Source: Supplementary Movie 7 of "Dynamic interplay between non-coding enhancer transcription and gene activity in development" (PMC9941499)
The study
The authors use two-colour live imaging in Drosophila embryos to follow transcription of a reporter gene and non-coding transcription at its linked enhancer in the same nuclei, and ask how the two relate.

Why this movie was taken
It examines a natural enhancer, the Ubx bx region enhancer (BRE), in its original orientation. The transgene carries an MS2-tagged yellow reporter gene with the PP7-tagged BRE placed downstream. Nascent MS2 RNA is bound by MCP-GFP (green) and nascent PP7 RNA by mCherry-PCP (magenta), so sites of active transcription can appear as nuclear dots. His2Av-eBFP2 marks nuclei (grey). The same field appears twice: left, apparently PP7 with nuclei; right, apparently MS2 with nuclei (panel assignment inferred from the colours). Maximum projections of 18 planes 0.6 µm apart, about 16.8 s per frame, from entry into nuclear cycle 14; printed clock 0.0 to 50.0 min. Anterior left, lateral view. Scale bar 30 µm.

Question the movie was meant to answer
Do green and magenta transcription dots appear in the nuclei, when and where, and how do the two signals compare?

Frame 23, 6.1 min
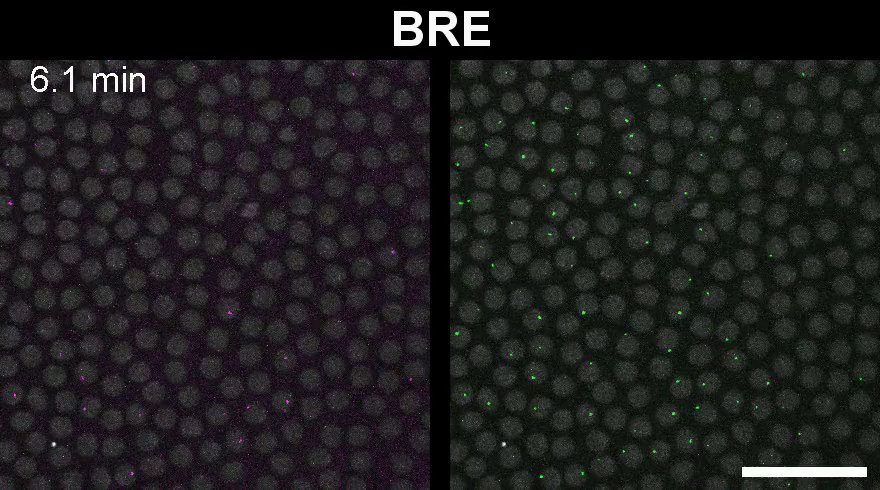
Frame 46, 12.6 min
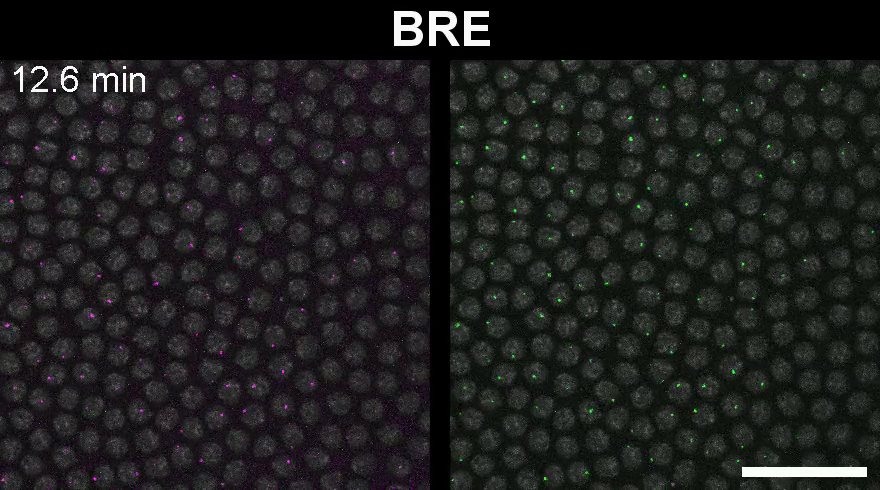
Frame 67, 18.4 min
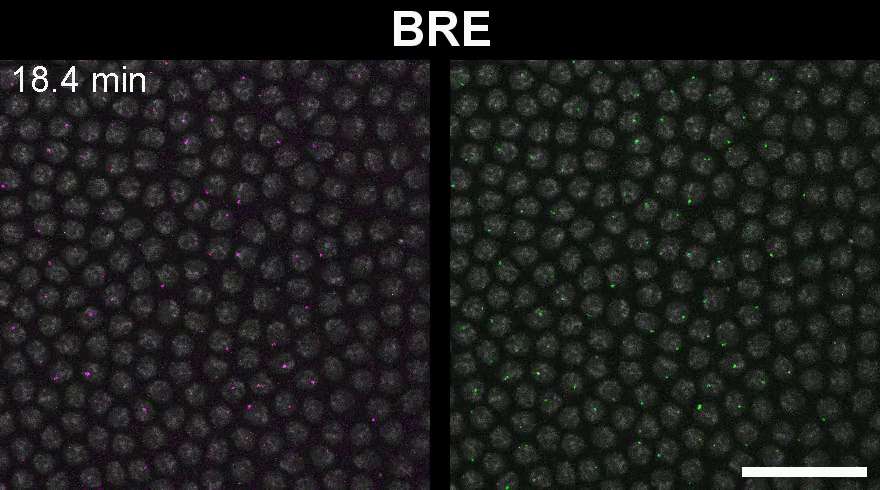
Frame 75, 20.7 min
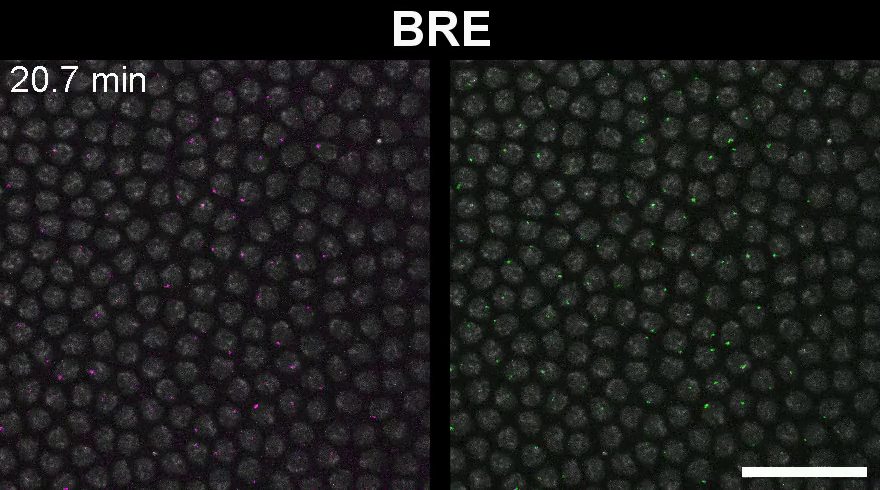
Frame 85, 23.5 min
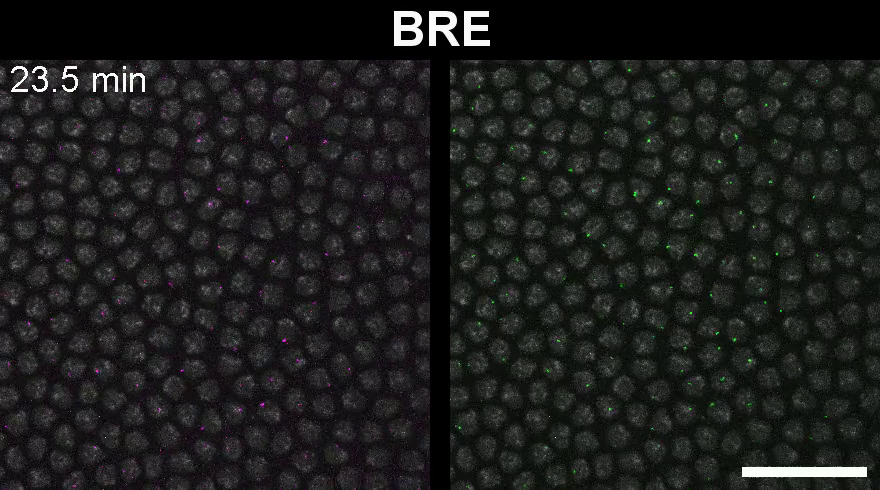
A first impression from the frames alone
Enhancer PP7 follows reporter MS2 at the same locus by about 3 min. Among nuclei where both units switch on early, my notes record PP7 after MS2 in 95 of 101, typically by 3 to 4 min. A similar order recurs in later fluctuations of single nuclei. The enhancer lies downstream of yellow, so polymerases running past yellow into the BRE would give a lag set by distance and elongation rate. Much of the apparent eRNA from this natural enhancer could then be gene read-through. A BRE start site that fires later, or is licensed by yellow activity, would look similar. The recurrence in later fluctuations argues against a one-off difference in activation timing.

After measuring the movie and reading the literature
Enhancer RNA signal trails its gene by 3 minutes
In a fly reporter, the signal read as enhancer RNA usually appears about 3.4 minutes after the neighbouring gene switches on at the same spot, mostly after long, early bursts; whether the same polymerases run on from the gene into the enhancer is untested.

What cannot be tested comes first. No movie here removes the yellow promoter, adds a terminator or mutates the BRE start site, so the cause of the lag is inferred. The timing is seen.

In the BRE reporter, PP7 comes on after MS2 in 132 of 151 nuclei, median 3.36 min, and cross-correlation peaks at the same lag, well above a null from other nuclei. Sixteen nuclei show PP7 first. The order is complete for MS2 onsets before 7 min, weakens to 65% by 12-22 min and is lost later. The only other movie of this construct shows the order in 82 of 87 nuclei, at 2.5 min, with bleed-through that forbids cross-correlation.

The lag is not a labelling delay: PP7 starts first more often in the outward and tandem reporters, and the -TSS panel shows no PP7 after 272 MS2 onsets.

A steady lag suggests polymerases travelling from yellow into the PP7 tag, which the cloning record places on the same strand (inference). But constant read-through is ruled out. With duration and peak adjusted for, the chance that PP7 follows a burst falls steeply with time; among matched bursts it drops from 16 of 26 to 1 of 26. Only 14 of 121 bursts shorter than 3 min gave PP7. PP7 spots in the outward embryo dim only from 52 to 38, so bleaching is too small.

The outward reporter also counts against read-through. There the excess at +3.4 min is -0.14, and a delayed MS2 copy added at gain 0.3 would have been found; early BRE gain is 0.8. Its extra promoter or different enhancer could block passage. Further points against: the authors state that the MS2 unit has a terminator, CAGE marks a BRE start, and published work links dense polymerases to faster, not slower, cleavage. I therefore put gated read-through at 45% and a BRE start licensed by yellow at 40%.

The paper plots the lag in Fig. 6d and Supplementary Fig. 2a without comment. Its inverted BRE probably carries PP7 antisense to yellow and so cannot test read-through. In Supplementary Fig. 16c, the one hairy trace has a PP7 peak 3-4 min after its largest MS2 peak, but none clear after an earlier burst. The reported association of PP7 with higher MS2 (Fig. 6f, S13b, S16e) could partly follow from gene activity.

Transit lags inside one gene are known (PMC8162642). New is a lag, gated by burst duration and stage, in a signal taken as eRNA, in one reporter and two movies.

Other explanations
1. BRE's own TSS, licensed by yellow activity with a delay (about 40%). For: CAGE peak, stated terminators, stage and duration dependence, no read-through in the outward cassette. Against: needs an undescribed coupling timed to about 3.4 min. Not separable from read-through with these data.
2. Independent, later BRE activation on a shared clock (about 10%). For: both fade with stage; the null is itself skewed to positive lag; late nuclei lose the order. Against: same-nucleus excess of 0.31 over other nuclei, and lag constant while MS2 onset moves.
3. Detection artefact (under 5%). PP7 starts first more often in outward (75 before, 48 after) and tandem (49 v 13), same reporters. No threshold enters the cross-correlation.
4. Bleed-through: -TSS shows no PP7 after 272 MS2 onsets. A small zero-lag spike in Movie 7 and a large one in Movie 8 are probably bleed.
5. Bleaching: brightness of PP7-on spots in outward falls only 52 to 38 over 50 min; too little for the loss seen in Movie 7. Different embryo, so partial.
6. Limited PP7 sensitivity may hide PP7 after short or dim bursts; peak and duration were adjusted for, not absolute RNA number.

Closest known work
Nearest opened: PMC8162642 (passages). Same: MS2 5' and PP7 3', PP7 delayed by distance over speed (mean 1.72 kb/min). Differs: both tags in one hunchback gene by design; its density-cleavage relation runs against strong-burst read-through. 
PMC9941499 (source, opened): lag plotted in example traces, not analysed. 
PMC10497285 (passages): Ubx-region lncRNA read-through silences the Fub-1 insulator, with terminator and inversion tests; no MS2/PP7 lag. 
PMC13439931 (passages): segmentation enhancer RNA; no lag or read-through passage found. 
PMC5665007: not in the open collection, not read. PMC8727962: abstract only. 
Left as new: the lag, its burst-duration and stage dependence in a signal taken as eRNA. Four searches (22, 23, 33, 34) found no reanalysis of it.

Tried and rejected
Constant-efficiency read-through. Threshold artefact (24). Bleed (32). Slow PCP (32). Bleaching as main cause (41). Inverted BRE as a decisive control (15). Movie 8 cross-correlation (bleed). Offset lag as evidence (unstable; dropped). Spatial difference in gain before 20 min: none clear (36). Not run: any genetic test; the hairy, inverted BRE and Additional-TSS constructs have no movies here.

